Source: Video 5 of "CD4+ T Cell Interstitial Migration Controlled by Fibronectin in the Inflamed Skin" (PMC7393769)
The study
The authors film mouse effector Th1 cells in the inflamed ear skin and in culture, and use pUR4, a peptide based on a bacterial adhesin that binds the amino-terminus of fibronectin and blocks its assembly into matrix, to test what fibronectin does for these cells.

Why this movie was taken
It is part of a culture test of how pUR4 might act. Fibronectin was mixed with a peptide for 30 min and then used to coat glass. Left panel: control peptide III-11C (500 nM). Right panel: pUR4 (500 nM). The Th1 cells (yellow), made in vitro from mouse CD4+ T cells, were not themselves pretreated; they are confined between the coated glass and a layer of agar with the chemokine CXCL10. The fibronectin is not shown. The dye or reporter behind the yellow is not stated for this movie. Spinning disk confocal, 20x, one image every 30 s for about 20 min; a clock is printed in each panel. Scale bar 100 µm.

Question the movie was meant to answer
Does pretreating the fibronectin coating with pUR4, compared with the control peptide, make any difference to how Th1 cells behave on it?

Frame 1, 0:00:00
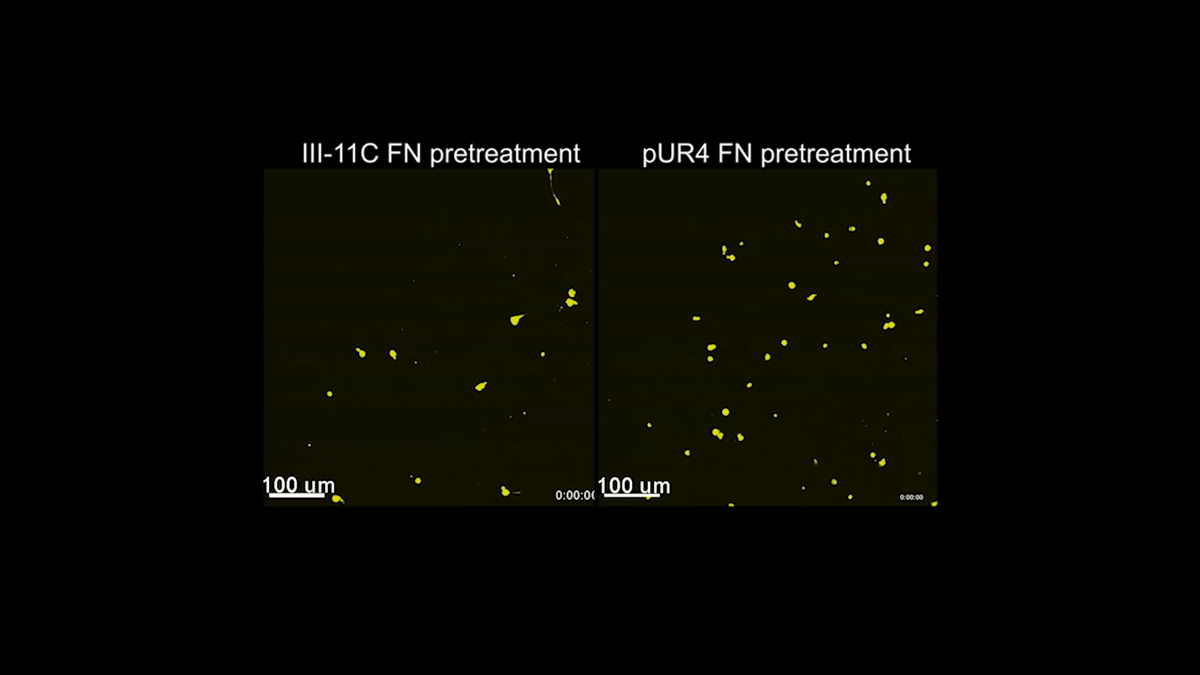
Effector Th1 cells are sandwiched between fibronectin-coated glass and CXCL10-loaded agar, so they have a surface to grip, a roof to push against and a chemokine to drive them. From other work, CXCL10 signals through CXCR3 to polarise T cells: actin pushes out a leading edge while myosin contracts a trailing uropod. Integrins such as αv and β1 family members can hold fibronectin at its RGD and related sites, though confined T cells can also crawl with little adhesion.

pUR4 binds fibronectin's amino-terminus, away from the RGD site. The test is therefore whether pretreating the ligand alters what the cells sense, perhaps through its conformation or how it coats the glass, rather than through matrix assembly by the cells.

Several cells on the control coating are already polarised, with a broad body tapering to a narrow process, and one at the upper edge is drawn into a long thread, perhaps held by a rear attachment. Others are round. The pUR4 side holds more cells, many compact and round but some elongated, so polarity is possible on both. The different cell numbers could simply reflect seeding or the field chosen, and one frame cannot show speed, direction or which end leads.

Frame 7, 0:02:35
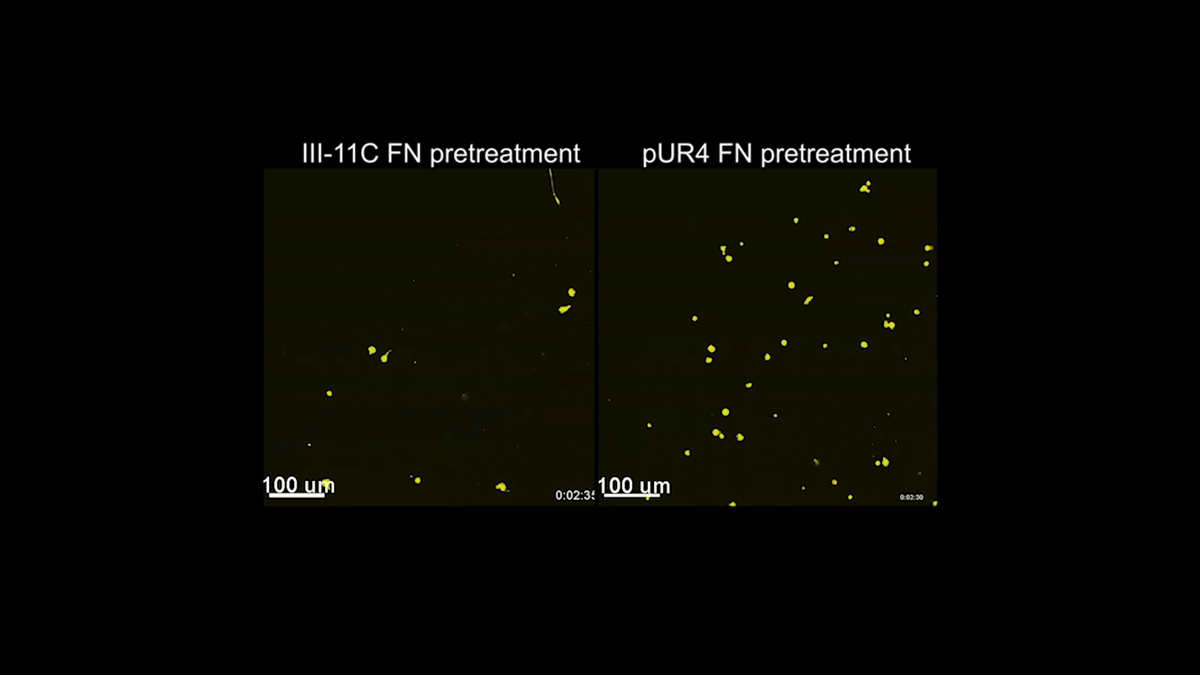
On the control coating, a larger share of the Th1 cells are crawling, and the earlier question of polarity is settled: the broad end leads and the narrow process trails. Two such cells advance about 20 µm in two minutes, roughly 10 µm/min, as expected if actin pushes the front and myosin retracts the uropod. Two others approach each other from opposite sides, one turning on the way, so there is no common heading. That fits chemokinesis under CXCL10-loaded agar better than a lateral gradient. The threaded cell's body has left the field while its tail tip stays put, supporting a rear anchor.

On pUR4-treated fibronectin most cells hold position and several elongated ones round up, yet one travels about 40 µm to meet a neighbour. Migration is therefore possible there, but less common so far. Stationary round cells occur on both sides, so cell health may contribute.

Several mid-field control cells fade together in one step, more likely lost focus than death.

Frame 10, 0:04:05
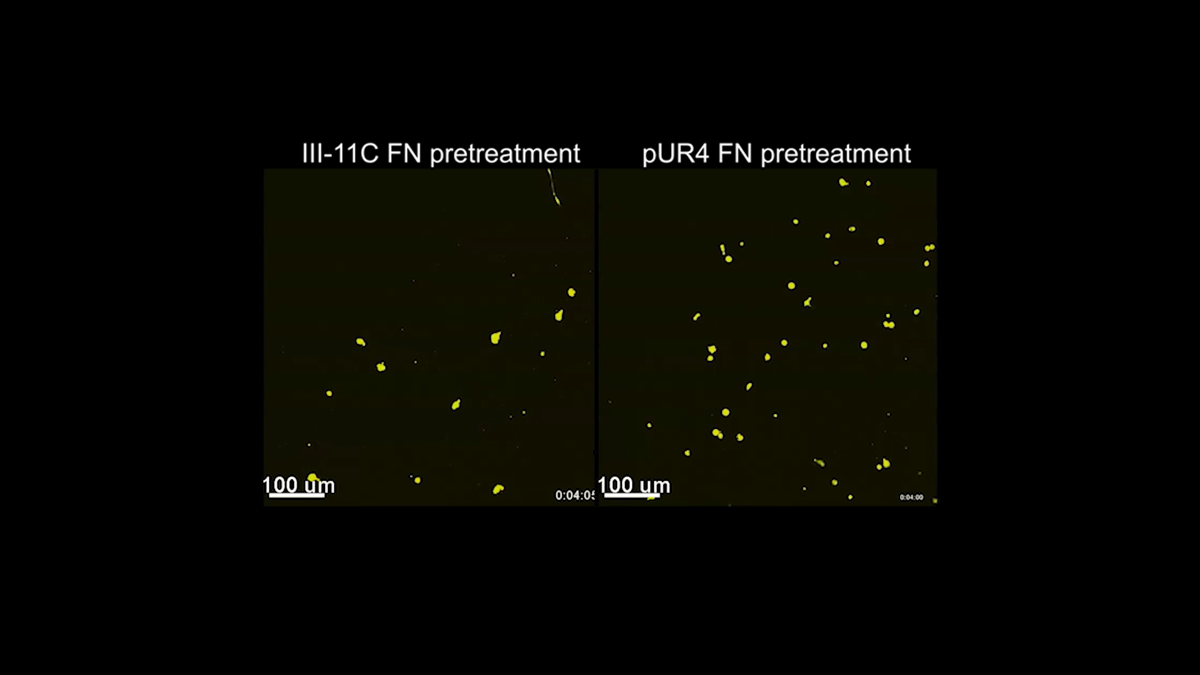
The Th1 cells on the control coating keep crawling, and one shows its rear letting go. Its thin tail stays fixed while the body edges away, then shortens within about 30 s, probably through uropod contraction after adhesions release. Its neighbour advances about 25 µm in 90 s. The cells that faded mid-field reappear together, polarised and moving, so that was lost focus, not death.

I should soften the earlier "no common heading": most control movers now share a leftward component, several with tails behind them, while round neighbours stay put. That argues against drift and leaves a local CXCL10 gradient possible, though there are few cells.

On pUR4-treated fibronectin, one cell leaves its neighbour and covers about 40 µm, at least as fast as the controls. Several others elongate or change shape with little net movement. Both protrusion and locomotion are therefore possible there; the difference so far is how many cells travel, perhaps reflecting weaker traction, cell condition or local chemokine.

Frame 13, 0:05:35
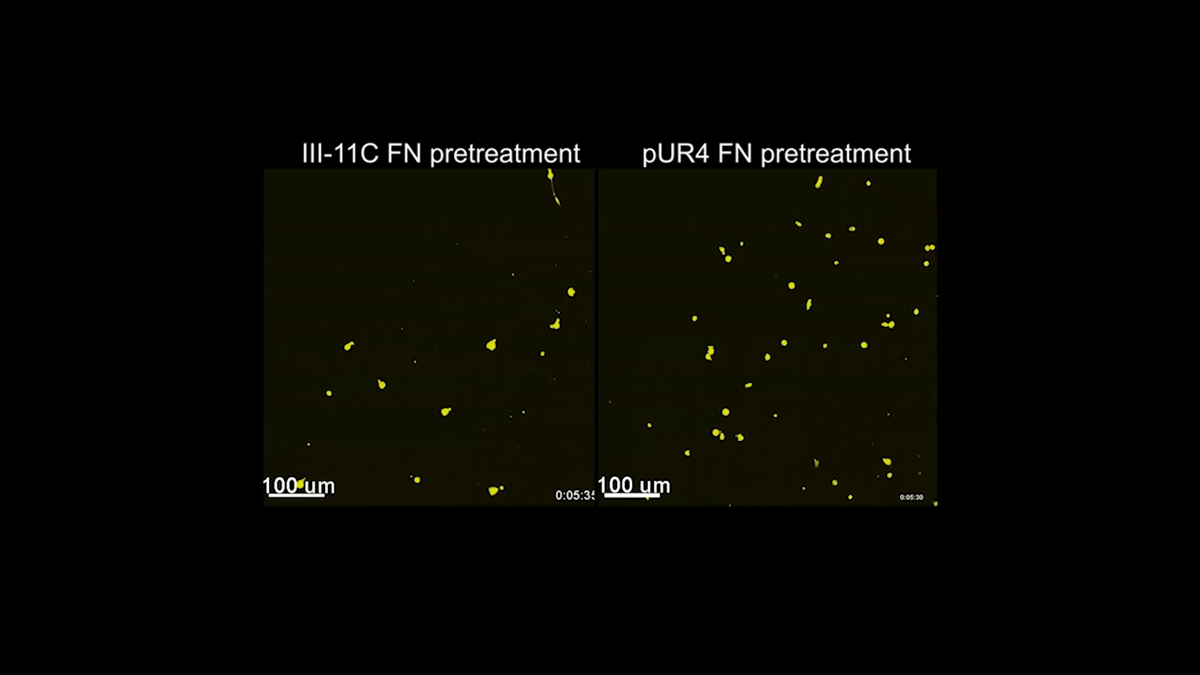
The Th1 cells on the control coating are steering as they crawl. Two neighbours cover about 25 and 30 µm in 90 s, up to about 20 µm/min, and their narrow tails swing round as the bodies curve. The simplest reading is that actin protrusion shifts along the front and the uropod is dragged into line behind. Most movers still share a left-and-downward component, so a local CXCL10 gradient remains possible, though the curving shows loose guidance at best. Round cells stay put.

The threaded cell's body re-enters the field while its tail tip holds, shortening the exposed thread. This supports the anchor; the cell has either reversed or been pulled back by tension.

On pUR4-treated fibronectin, the fast cell travels another 45 µm or so, and a small cell shifts about 20 µm beside its neighbour. Others switch between round and elongated almost in place, so they can polarise without gaining ground. Limited traction, cell condition or weaker local chemokine could each explain that.

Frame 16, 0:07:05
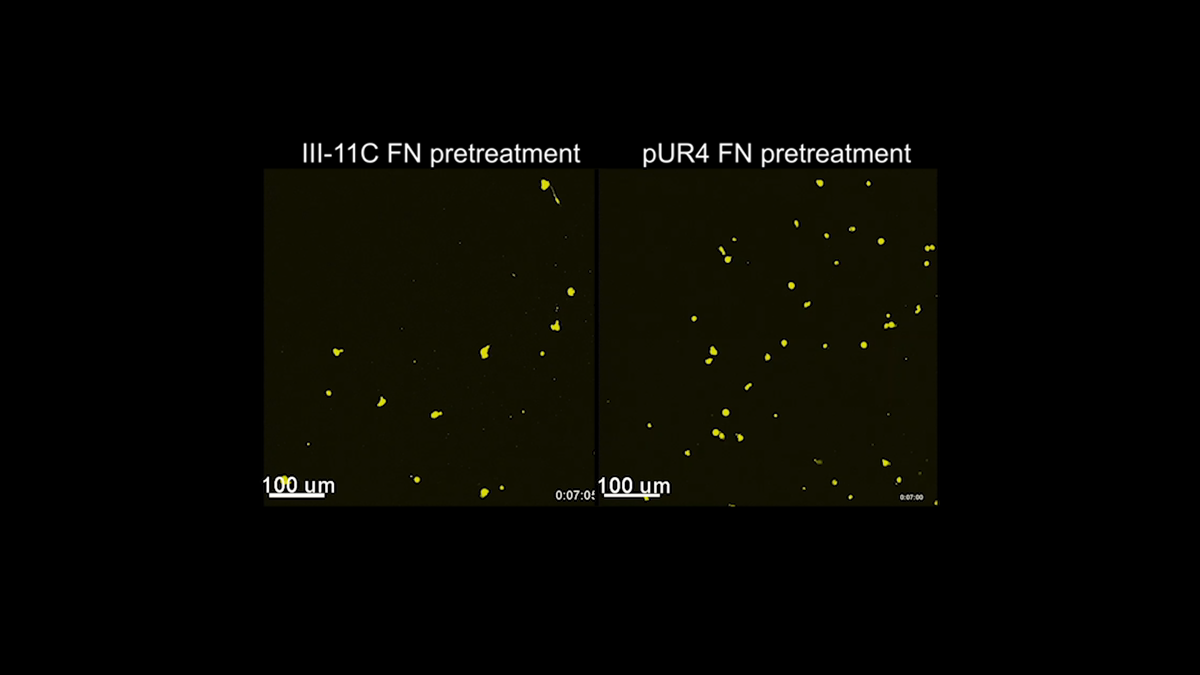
The Th1 cells on the control coating keep their polarity as they crawl and reorient from the front. Several movers gain about 15 to 30 µm in 90 s (roughly 10 to 20 µm/min). One travels down the field, then bends its broad front leftward while its narrow tail still points back along its path. This supports steering by shifting actin protrusion, with the uropod following. The shared left-and-downward bias continues, but nearby round cells stay put, so drift remains unlikely.

The threaded cell's body returns into the field and broadens, moving sideways as well as toward its fixed tail tip. That steady, oblique path makes simple elastic recoil less likely; it is probably crawling while still tethered.

On pUR4-treated fibronectin, the fast cell stops. It changes shape within a few micrometres of where it arrived, so it has lost travel but not the ability to protrude; a less supportive patch, lost chemokine drive or a spontaneous pause could each do this. One small round cell moves another 20 µm or so away from its neighbour, while two elongated cells become more compact in place. Most cells still do not travel, which fits weaker traction, though poorer cell condition is not excluded.

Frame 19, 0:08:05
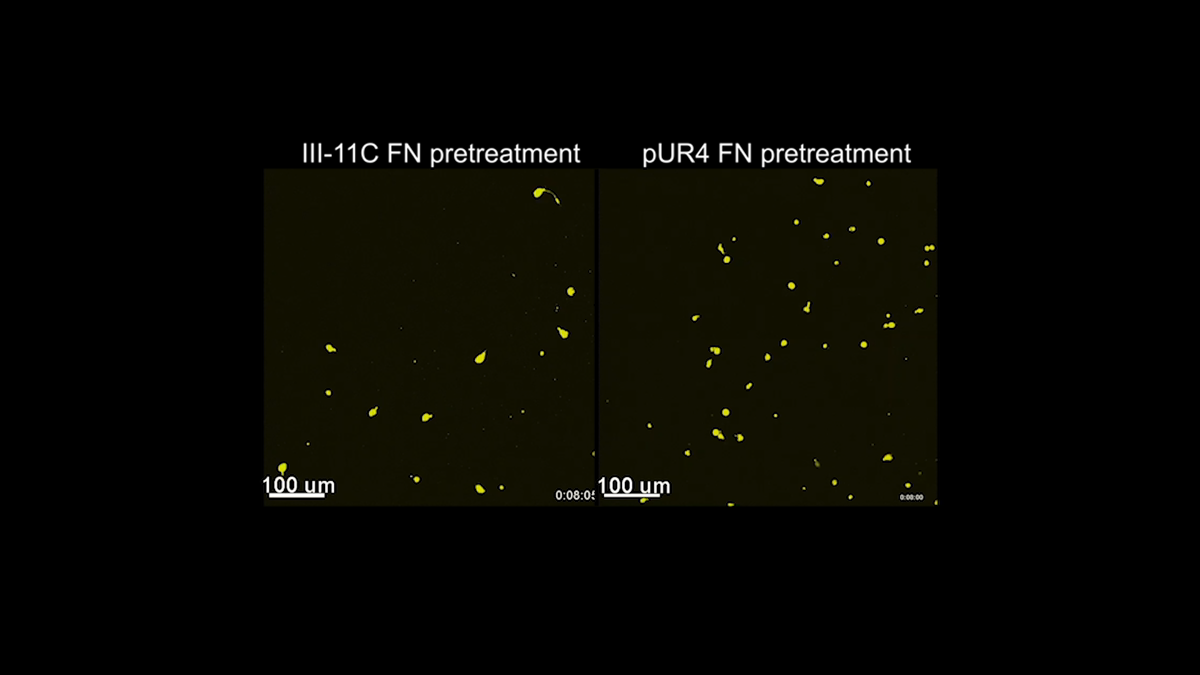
The Th1 cells on the control coating crawl steadily, but not all the same way. Three mid-field cells advance about 15 to 25 µm in 1 min, down and leftward, with narrow uropods trailing. Another goes the opposite way, down and rightward by nearly 20 µm, while one near the lower left climbs about 20 µm with its tail pointing down. The shared bias I noted is therefore weaker than it seemed, and random chemokinesis is at least as likely as a gradient. Round neighbours remain still.

The tethered cell moves another 20 µm or so sideways around its fixed tail tip, and the thread bows into an arc. A taut tether should straighten, so the body is probably driving itself rather than recoiling.

On pUR4-treated fibronectin, several cells lengthen, reorient or extend a protrusion almost in place, and the former fast cell stays arrested. The small round cell that left its neighbour covers another 20 µm on the same heading, so sustained travel does occur here in one cell. It shows no clear uropod, so it may be crawling with little visible polarity or be carried passively. For the others, limited traction or unstable polarity fits better than general inactivity, though poor health could explain the persistently round ones.

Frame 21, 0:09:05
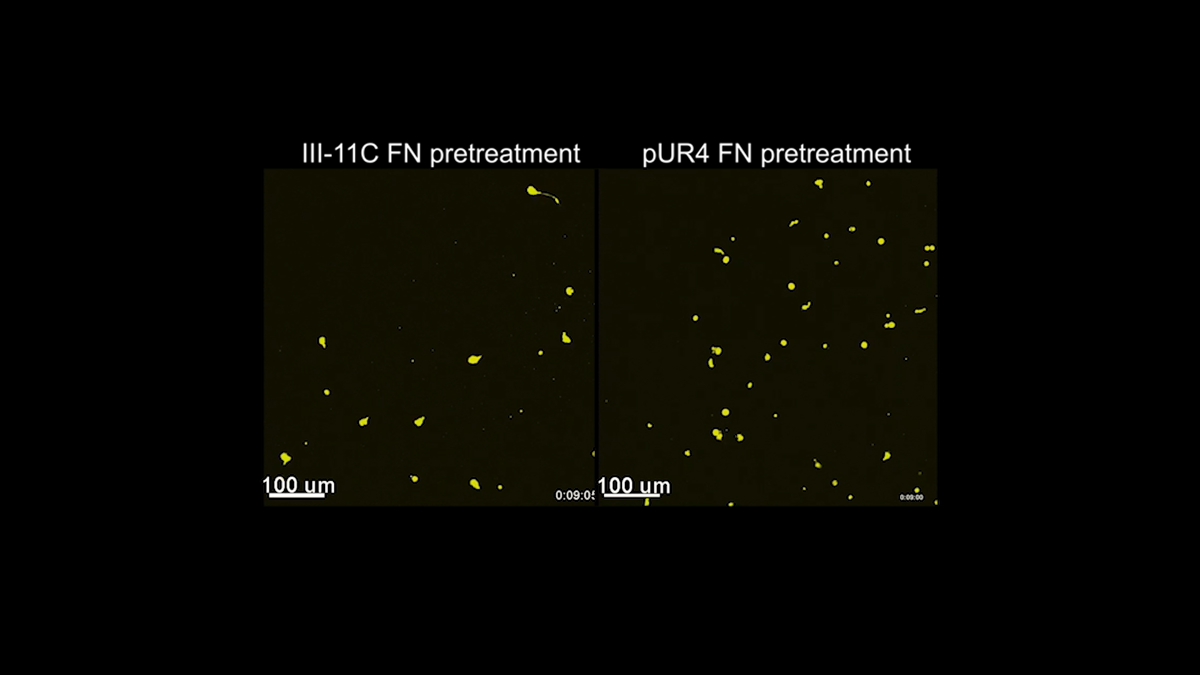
The Th1 cells on the control coating keep crawling while changing heading one by one, which further favours random chemokinesis over a shared gradient. One cell on the left gains about 20 µm in 1 min and swings from leftward to upward, its uropod rotating to point down behind it. Two mid-field neighbours still travel down and leftward, by about 15 to 25 µm. The climber near the lower left gains another 20 µm, then broadens into two front lobes, probably competing actin protrusions before a turn. The round cells stay put.

The tethered cell moves about 10 µm away from its fixed tail tip, so the thread lengthens and loses some of its bow. Elastic recoil could not do this, so the body must be crawling.

On pUR4-treated fibronectin, one round cell elongates, another rounds up and others bend or reorient, nearly all in place. The small round cell is the exception: it keeps the same heading and covers another 20 µm in this minute. Polarisation elsewhere still rarely becomes travel, consistent with poor traction, though cell condition remains untested.

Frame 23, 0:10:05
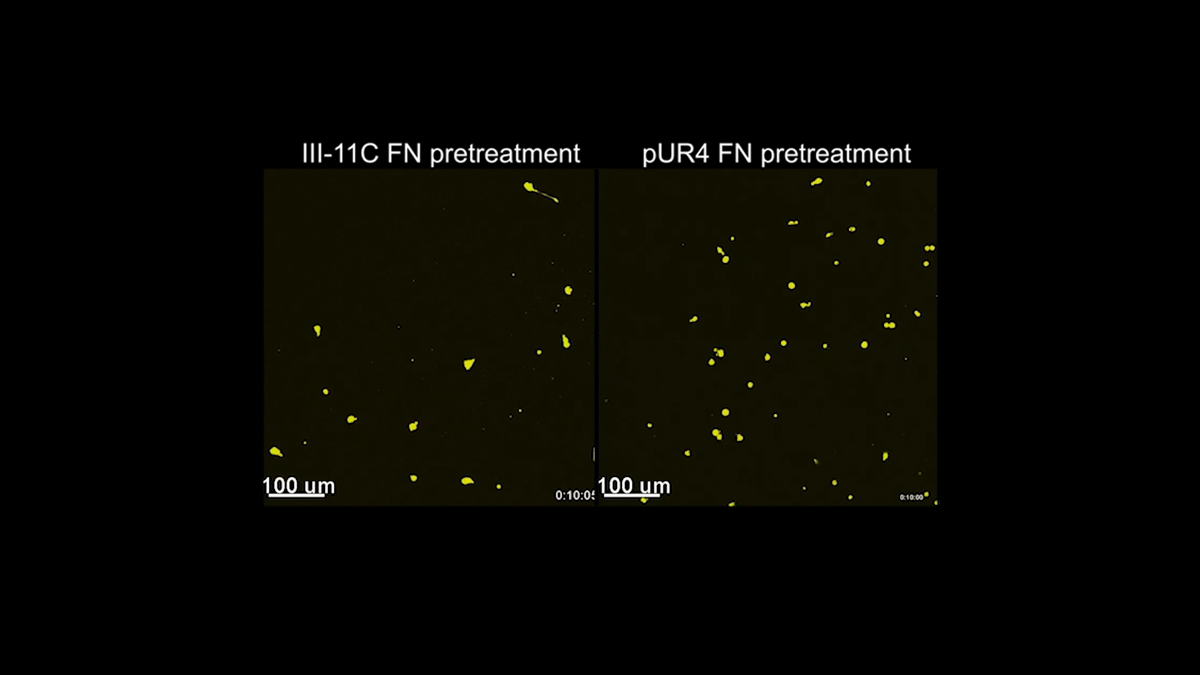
The Th1 cells on the control coating keep crawling, and several complete turns. The lower-left cell gains about 20 µm in 1 min as its two-lobed front becomes a single one heading up and left, with the uropod swinging round behind, as if one actin protrusion had won. The cell above it climbs a similar distance. The cell near the right edge gains less than 10 µm, nearly straight down, while the one along the lower edge continues left. Five of the six movers have a leftward component, but round cells and specks also slip about 3 µm that way in this minute, so part of it is drift of the field. A weak local gradient remains open beside chemokinesis.

The tethered cell moves about 5 µm farther from its fixed tail tip, and the bowed thread straightens, suggesting that crawling has taken up the slack.

On pUR4-treated fibronectin, two round cells elongate and an elongated one becomes compact, with little displacement, while the small round cell travels another 20 µm along the same line. Polarity still seldom yields travel, and reduced traction remains only one explanation.

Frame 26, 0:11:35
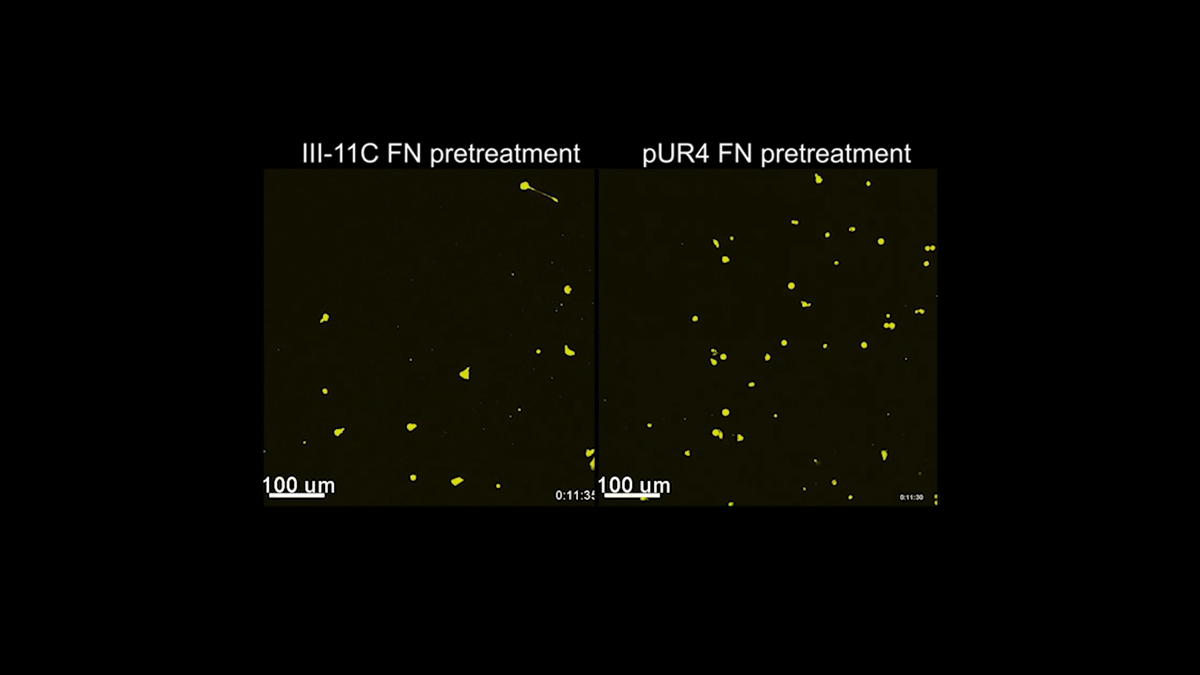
The Th1 cells on the control coating keep crawling but no longer share a direction, so the leftward bias does not hold from minute to minute. The upper-left cell swings its uropod round to point down and left and advances about 25 µm in 90 s, up and right. Another near the right edge moves down and slightly right by nearly 20 µm, while one in the lower left gains about 30 µm down and left and the former climber leaves the field. Random chemokinesis explains this mix more simply than a steady gradient. One cell pauses, its short rear process rotating almost in place, so polarity and travel can separate here too.

The tethered cell gains only about 7 µm from its fixed tail tip, perhaps because the now straight tether resists it.

On pUR4-treated fibronectin, a lobed cell comes apart within 30 s into a smooth round body and a cluster of dim specks beside it. This could be a fragmenting cell, or a dim, speckled cell separating from its neighbour. The small round traveller reaches the edge of the field. One cell moves about 15 µm away from its round neighbour, and others round up or reorient in place, so protrusion still seldom yields travel. Weak traction remains plausible, as does poorer cell condition.

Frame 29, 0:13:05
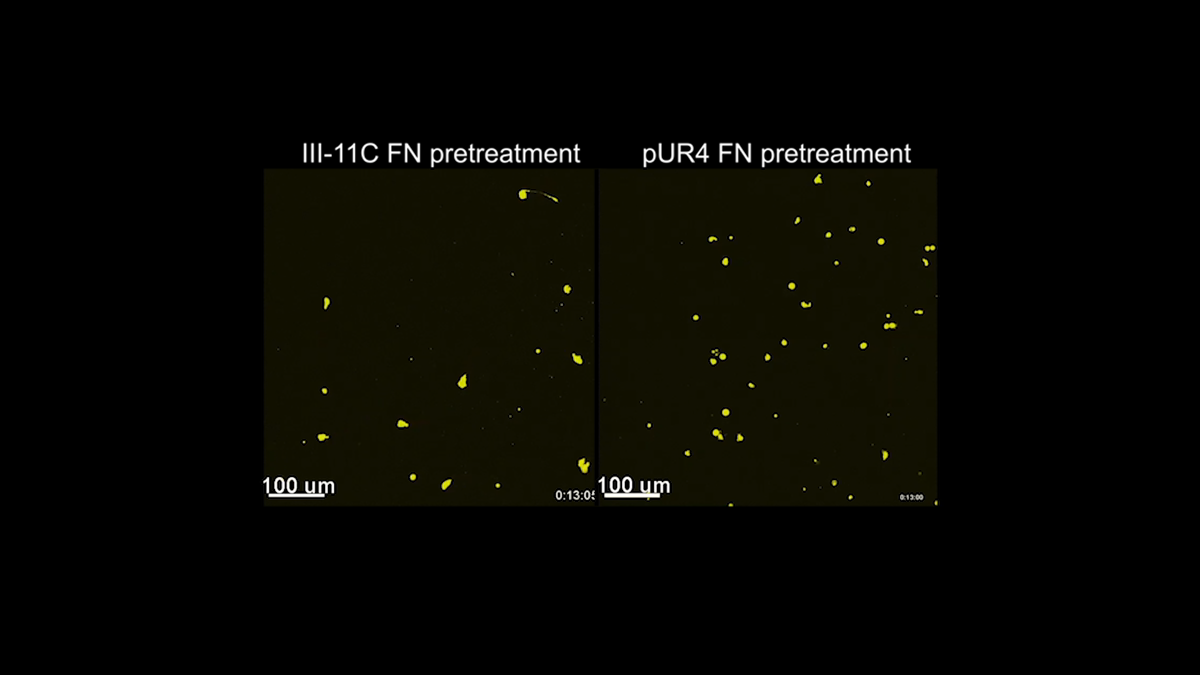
The Th1 cells on the control coating keep converting polarity into travel. Six move about 15 to 30 µm in 90 s, each going its own way: the upper-left cell climbs with its uropod below, one near the right edge moves down and right, and the others head leftward at different angles. This still favours chemokinesis. Two cells at the lower right come into contact and shift together, down and leftward, without separating yet. This could be adhesion or a chance meeting of their paths.

The tethered cell crawls about 15 µm sideways while staying roughly the same distance from its fixed tail tip, and its thread bows again. My suggestion that a straight tether was resisting it now looks weaker, because a thread under strong tension should not curve unless it also sticks to the glass along its length.

On pUR4-treated fibronectin, a few cells bend, elongate or reorient, but none clearly travels more than about 10 µm. Their shape changes argue against general inactivity and fit poor traction, although cell condition remains untested.

